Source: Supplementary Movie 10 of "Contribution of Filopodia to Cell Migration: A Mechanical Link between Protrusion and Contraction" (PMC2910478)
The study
The authors film living B16F1 mouse melanoma cells carrying pairs of fluorescently tagged actin-binding proteins, and follow filopodia (here meaning all thin peripheral actin bundles) and cell movement together.

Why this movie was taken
It is one of several that show filopodia and myosin II in the same migrating cell. The cell is transiently transfected with mCherry-alpha-actinin-1 (red, an actin cross-linking protein) and GFP-myosin II (green, the motor protein), on glass coated with 5 µg/ml laminin. No drug treatment is mentioned. One panel, both colours merged; Zeiss Axiovert 200M, 100x oil objective, 37 °C. Images 30 s apart, so about 49 min if each of the 99 frames is one time point. No clock or scale bar is visible in the frames supplied.

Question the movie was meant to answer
How do filopodia move relative to the cell's direction of migration, and where is myosin II relative to them?

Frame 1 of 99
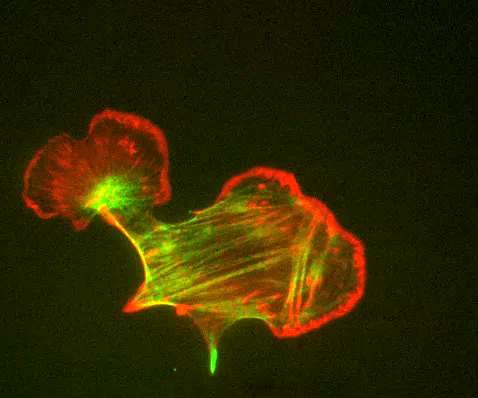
B16F1 melanoma cells crawl on laminin by polymerising a branched actin network that pushes a thin lamellipodium forward, while filopodia, here meaning all thin peripheral actin bundles, form within or beside it. From other work, alpha-actinin cross-links these filaments, and myosin II filaments behind the lamellipodium slide actin to build contractile bundles, pull on adhesions and retract the rear. The movie asks how peripheral bundles move relative to migration, and whether myosin II joins them.

The system starts with its protrusive and contractile zones already separated. Alpha-actinin (the probable partner marker) fills a continuous lamellipodial rim around the broad front and most of a second, fan-shaped lobe, whose outer rim is already broken where its two halves meet; myosin II is scarcely detectable in either rim. Behind the broad front, both proteins share long stress fibres in the body, plus steeper bundles running nearly parallel to the leading edge, possibly former peripheral bundles now loaded with myosin. Taut concave edges between pointed corners suggest tension between adhesions, and a narrow tail ends in a myosin-rich tip, probably a retraction site.

The fan has fine radial ribs converging on dense myosin at its base, and joins the body by a neck. It could be a competing front of the same cell or an abutting neighbour; later movement should help decide.

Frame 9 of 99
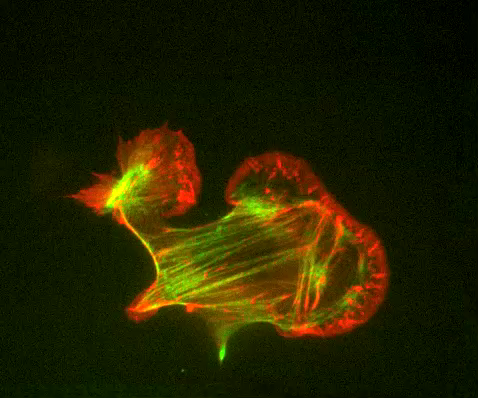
The fan gives up its outer edge and retracts, while the broad front keeps advancing. Its outer margin loses the alpha-actinin rim within about 2 min, while its tip still stands nearly in place; most of the collapse follows, so that by now about a third of the fan's area is gone and the ribs are left as pointed spikes. This order suggests that actin assembly failed before contraction pulled the edge in. As the edge comes in, myosin II condenses from a diffuse patch into a compact bar across the rib bases, probably drawing them together. The spikes carry alpha-actinin but little visible myosin, so they are probably exposed ribs or retraction fibres rather than newly extended filopodia. The fan's side facing the body keeps its lamellipodium and moves toward it.

The broad front and its upper lobe widen, and short radial alpha-actinin bundles appear in their rims, with myosin gathering behind them. These may be microspikes, or partly young adhesions. The steep inner bundles hardly move once stage drift is discounted, so they are probably anchored while the front outruns them. The myosin-rich tail shortens, supporting rear retraction. The fan remains joined by a taut bundle, favouring one cell without proving it.

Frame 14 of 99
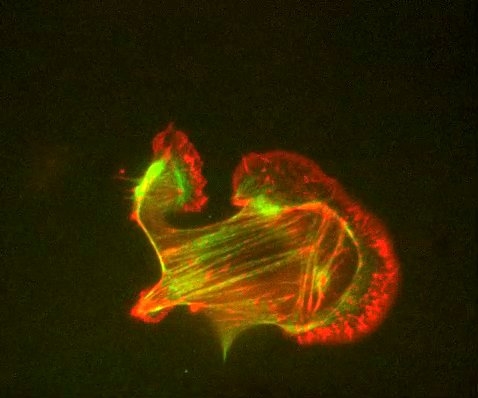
The fan's outer side finishes collapsing and becomes a contractile rear edge. The spikes disappear into the advancing edge, leaving a few thin strands and an alpha-actinin-positive spot in place, which fits retraction fibres and a stuck remnant rather than extending filopodia. The myosin II bar moves inward with this edge and aligns with the taut bundle along the neck; continuous cytoplasm there strengthens the one-cell reading. A second myosin band forms behind the body-facing lamellipodium, whose net advance is now slight.

At the broad front, scattered myosin and alpha-actinin consolidate into one continuous curved bundle behind the rim. Myosin filaments have probably gathered actin there into a transverse arc, while the lamellipodium ahead advances and its alpha-actinin clusters brighten. Those rim clusters still carry little detectable myosin. The inner steep bundles stay put.

The tail tip loses most of its myosin signal but stays attached, so local myosin accumulation there did not produce prompt detachment.

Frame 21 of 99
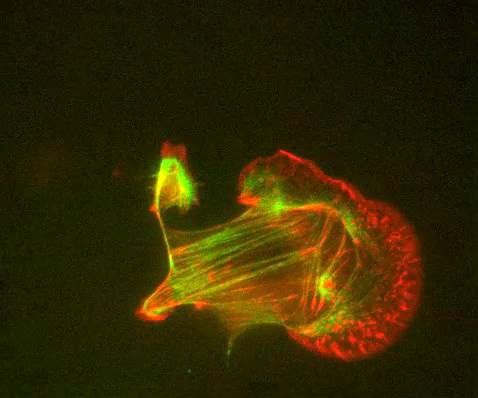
The cell resolves its competing fronts: the fan loses its body-facing protrusion and turns into a rear appendage, keeping only an alpha-actinin cap at its far end. Its body-facing lamellipodium thins, loses its alpha-actinin rim and collapses to short spikes, while the two myosin II bands converge into a compact arch. The neck empties to a taut cord, so contraction is probably reeling the fan in.

The broad front advances steadily over the static inner bundles. Its alpha-actinin clusters change from a crowded rim into separate, mostly radial streaks spread behind a smoother edge. This would fit young adhesions left in place as the edge passes, although rearward-flowing microspikes remain possible. They still show little myosin.

The transverse arc proves transient: it drifts slowly inward, as arcs do in other migrating cells (PMC4714978), and fades through its middle while myosin persists in patches toward its ends; new lamella probably spreads faster than contraction can consolidate it. Myosin also condenses around an alpha-actinin core among the inner bundles, its role unclear. The upper lobe stalls, its edge flattening into a bright line, perhaps a fold or laterally tilted bundle. The tail thins to a thread but holds.

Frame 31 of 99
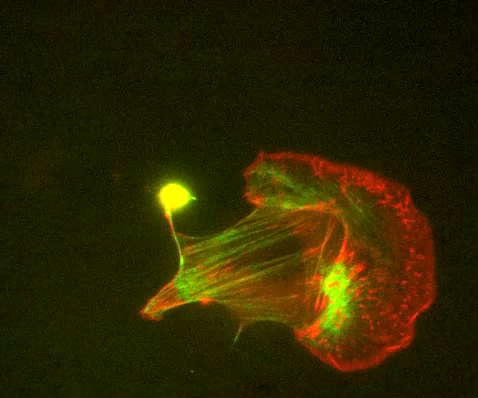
The fan completes its conversion from front to detached-looking remnant: the alpha-actinin cap at its far end retracts, its edges collapse inward and it rounds into a compact ball rich in myosin II and alpha-actinin, still tethered by the cord. The ball's brightness partly reflects thickness, so it need not mean new myosin recruitment.

In the broad front, the myosin condensate among the inner bundles and the lower remnant of the arc enlarge and fuse into one dense aggregate, with alpha-actinin streaks radiating from its borders. Myosin filaments probably assemble on actin there and pull against these streaks, which may be adhesion-anchored bundles. The upper myosin band instead disperses, so contractility becomes asymmetric.

The rim's alpha-actinin streaks thin into sparser puncta, especially toward the lower side, consistent with turnover. The upper lobe's bright edge breaks up as its indentation fills. The lower front develops angular steps edged by oblique alpha-actinin bundles, and from about frame 23 one such bundle travels with its step along the edge from the lower side to the forward-facing edge. It could be a tilted filopodium sliding sideways or a fold carried by a travelling protrusion. Overall advance is modest; the rear corner narrows but holds.

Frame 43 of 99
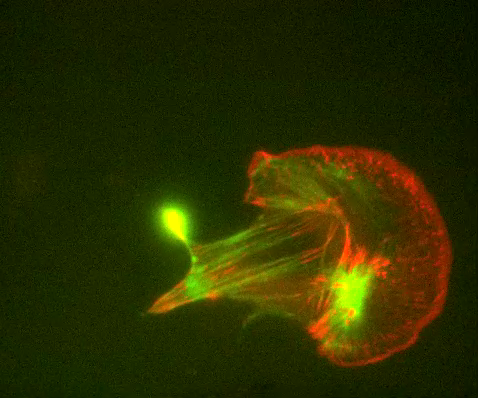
The cell polarises more clearly: its broad front rounds into a crescent and moves out except along the lower edge, while peripheral bundles run sideways along it. Oblique alpha-actinin bundles, each at a small step in the edge, travel from the lower flank across the forward-facing edge toward the upper front, several times faster than the edge itself advances, and show no clear myosin II enrichment. Tilted bundles elongating at their tips as the network flows rearward would slide this way, as proposed for lateral filopodial drift elsewhere (PMC7296148); a laterally travelling wave of protrusion or folding is the alternative.

Most alpha-actinin puncta in the lower lamella disappear, while streaks at the myosin aggregate's front and upper border thicken and cluster. Nascent adhesions probably turn over far from the aggregate while tension reinforces bundles beside it. The aggregate becomes compact and shifts toward the front past the nearly static inner bundles, perhaps by assembling myosin ahead and losing it behind.

The ball becomes a teardrop as its cord shortens toward the body, strengthening the one-cell reading, and loses alpha-actinin signal faster than myosin. The lower flank pulls in, but the rear corner stays fixed, so its adhesion probably still holds.

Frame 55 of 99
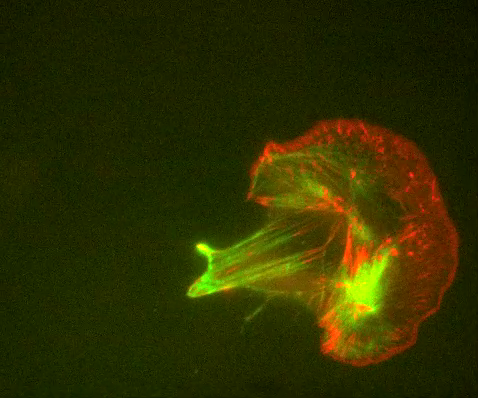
The cell recovers its old fan and at last releases its rear while its front turns toward the upper side. The rear corner, fixed until about frame 44, now pulls in steadily, and myosin II becomes prominent along its formerly alpha-actinin-rich margin, fitting contraction combined with adhesion release. The ball shrinks into the cord, mostly in the last few minutes, until only a stub remains and no fragment is left behind; its contents have probably returned to the body, which strongly supports one cell. Its out-of-focus halo fades too, supporting thickness as part of its earlier brightness. The thinned remnant of the original narrow tail stays nearly in place beside the lower flank, probably as a retraction fibre.

The upper front advances most, the forward-facing edge little, and the lower edge nearly stalls. Alpha-actinin bundles keep travelling along the edge toward the upper front. The myosin aggregate sends fibrous arms toward the front, alongside thickening alpha-actinin streaks, suggesting that myosin spreads along or assembles on these bundles. Large alpha-actinin puncta now lie well behind the upper rim, consistent with adhesions or bundles left as the edge passes. Most still lack visible myosin. The inner bundles remain nearly fixed.

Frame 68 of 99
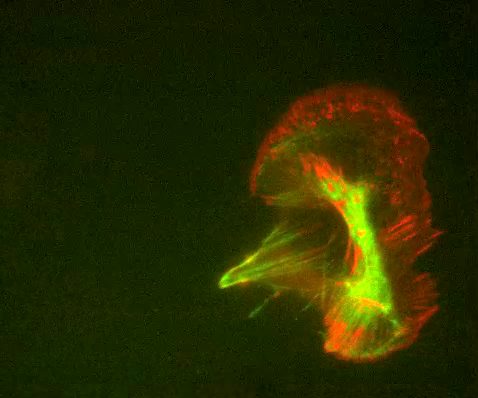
The cell completes a turn. Its upper front keeps advancing while the formerly forward-facing edge switches to retraction from about 27.5 min, repeating the fan's earlier loss of protrusion. A notch deepens in that edge, its alpha-actinin rim fades as it starts inward, and streaks beneath it become separate spikes at the retreating margin. Their tips lie inside the area the cell already covered, so they are probably exposed, adhesion-anchored bundles or retraction fibres rather than newly extended filopodia.

The myosin II aggregate lengthens toward the upper lobe mainly from about 29 min and joins the patch there, forming a dense band along the cell's concave inner border. Since retreat slightly precedes this growth, weakened actin assembly or adhesion may have started it, with contraction assisting. The frontward streaks remain largely myosin-free, weakening my suggestion that myosin spreads along them. At the band's upper end, alpha-actinin bundles thicken toward the advancing lobe, perhaps reinforced by tension.

Along the lobe's edge, an alpha-actinin-rich step travels from the rearward flank over the top, opposite to the earlier bundles, so sideways direction is not fixed.

The last stub is absorbed into the tail margin, and the narrowing tail retracts, leaving strands nearly in place.

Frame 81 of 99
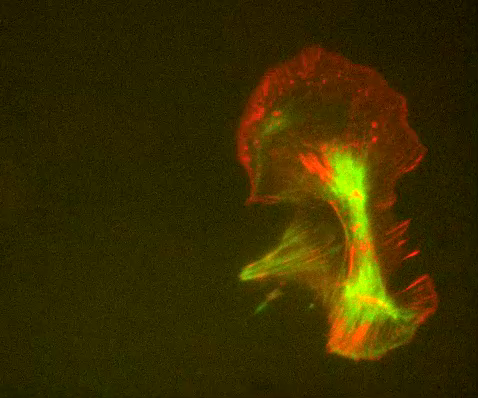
The cell commits to its upper front and stretches into two lobes joined by a narrowing waist. The upper lamellipodium keeps advancing, and its flank facing the tail also moves outward, while the former front beside the waist retracts between alpha-actinin spikes. Their tips draw inward too, more slowly than the edge between them, and they carry little visible myosin II, again fitting exposed adhesion-anchored bundles rather than growing filopodia. Beside the lower lobe, however, the jagged margin smooths into a small fan with ribs, probably a local recovery of protrusion.

The myosin band straightens but comes apart at the waist: myosin there falls by about 40%, while alpha-actinin hardly changes and both ends stay dense. Myosin may disassemble there or be drawn toward the ends as the waist stretches. The upper end broadens into a brush that spreads into the advancing lobe; alpha-actinin puncta line its border midway and later largely disappear. The thick bundle beside it stays put, so it is probably anchored.

On the tail-facing flank, radial rim streaks give way to a dense alpha-actinin margin, and diffuse myosin behind it condenses into a small patch. The tail tip creeps in with dimmer myosin, leaving a strand, faintly connected at most, and a separate spot.

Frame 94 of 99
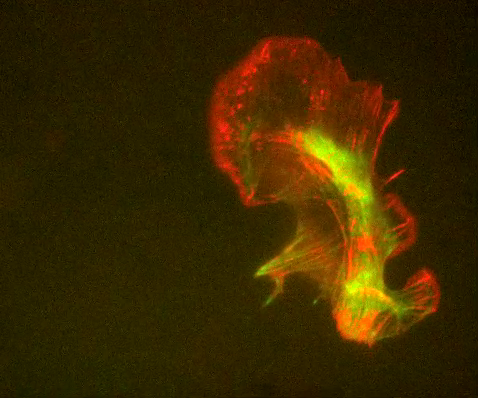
The cell turns again: the upper lobe's flank nearest the waist retracts while its tail-facing flank keeps advancing and takes over as the front. The retreating flank loses its smooth alpha-actinin rim as it steps inward between ribs.

From about frame 83 an alpha-actinin bundle travels along the rim from the tail-facing flank over the top, several times faster than the edge advances, then stops on the retreating flank, where it lies along the margin. It moves away from the new front. A separate peripheral spike is left outside the margin almost in place. Neither carries clear myosin II. Sideways travel may therefore end where the lamellipodium is lost and bundles stay anchored.

The myosin band's upper end narrows and bends toward the new front, and the waist between its two dense ends keeps losing myosin. Alpha-actinin bundles extend from its tip across the lobe, probably actin aligned under tension, while the thick bundle beside it thins. The small myosin patch loosens into thin fibres along the advancing flank, and alpha-actinin puncta multiply behind its rim.

Beside the waist, the edge re-protrudes around former spikes as a rimmed ruffle or lamellipodium, so that retraction was reversible. The lower lobe's far margin pulls in. The tail shortens further, its strand now clearly attached; the separate spot stays nearly in place.

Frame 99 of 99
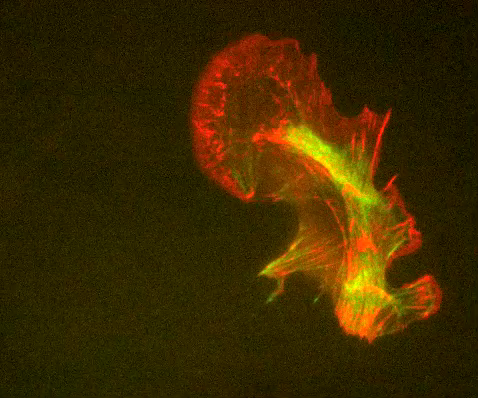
The cell carries its turn through: the upper lobe's new front advances steadily while the opposite flank collapses toward the myosin II band, shifting the lobe rather than simply enlarging it. At the front, alpha-actinin puncta lengthen into radial streaks behind a smooth rim, although sharper focus may contribute, and the edge bulges past a nearly fixed lower corner, probably an adhesion site. The streaks could be maturing adhesion bundles or embedded microspikes; they carry little visible myosin.

On the retreating flank, a gap between ribs deepens into a rounded notch. Nearby alpha-actinin puncta give way to an arc reaching the myosin band's tip, perhaps actin gathered by inward flow. That tip creeps frontward and the alpha-actinin ahead of it condenses, fitting assembly or transport toward the new front. Thin myosin fibres remain near the lower corner. A myosin fibre also brightens along the concave edge between the waist and the lower lobe, probably a new contractile border.

Beside the waist, the protrusion spreads up to the stranded spike, which barely moves and could be reincorporated. Across the movie, some peripheral bundles travel sideways along advancing edges and others stay nearly put as retreating edges pass them, with myosin mainly behind.

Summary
A melanoma cell crawls by coordinating actin-driven protrusion with myosin II contraction, and this one repeatedly changes which edge leads. Times assume 30 s per frame. At 0 min it has two competing fronts, both largely rimmed with alpha-actinin and nearly free of visible myosin. Within about 2 min the fan loses its outer rim, then collapses as myosin II condenses across its rib bases. By 15 min it is a tethered ball, and by about 30 min it has drained almost entirely into the body. Meanwhile the broad front spreads into a crescent, and by 15 min a dense myosin aggregate has formed behind it. The upper front then takes over. The original front retracts from about 27.5 min, and the aggregate lengthens into a band by 33.5 min. By 40 min the cell is two-lobed, and the band has lost much of its myosin at the waist while both ends stay dense. Between 40 and 49 min the upper lobe turns again, and the band's upper tip bends toward the new front. The rear corner holds until about 21.5 min, then retracts; the original narrow tail thins to a strand that is probably adhesion-anchored.

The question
The movie answers partly. Peripheral alpha-actinin bundles show at least two behaviours. Some travel sideways along the edge, several times faster than it advances: from the lower flank toward the upper front (frames 23–56), then the opposite way over the upper lobe (57–68, 83–89). The first set moves toward the next front and the last away from it, so direction is not tied simply to migration. They sit at steps in the edge, so a travelling protrusion or fold is not excluded. Other bundles stay nearly fixed or move less than the edge, so retreat exposes them as spikes (frames 9, 68–81) or strands one outside the margin (94–99). Many puncta behind advancing rims are too short-lived to track. Myosin II lies mainly behind, in arcs, the aggregate or the band, and is scarcely detectable in peripheral bundles. The inner bundles carrying both proteins at frame 1 may be former filopodia, but their origin is unseen. Some streaks could be adhesion bundles, and the alpha-actinin marker is inferred.

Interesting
1. At the fan (frames 1–9) the alpha-actinin rim fades before most of the retraction; at the original front (from frame 56) it dims as retreat starts, slightly before the myosin band lengthens. Failing actin assembly may therefore trigger collapse, with myosin pulling afterward. Fairly sure of the order at the fan, less at the front and of the cause. Test: image an Arp2/3 marker with myosin at short intervals, and locally inhibit either Rac or myosin.

2. The myosin aggregate grows into a band that then thins at the waist while its upper tip bends toward the new front (frames 43–99). It could steer the turn or merely follow it; I am sure of the reshaping, unsure of its role. Test: locally photoinactivate myosin with light-activated blebbistatin, and track single myosin filaments to separate transport from assembly.

3. Bundles travel along the edge and one stops where the edge retreats (frames 83–94). Tilted bundles sliding on rearward-flowing actin or a protrusion wave could do this; I am sure of the travel, unsure of the mechanism. Test: film fascin or VASP at bundle tips with actin speckles at short intervals, and compare bundle tilt with speed.

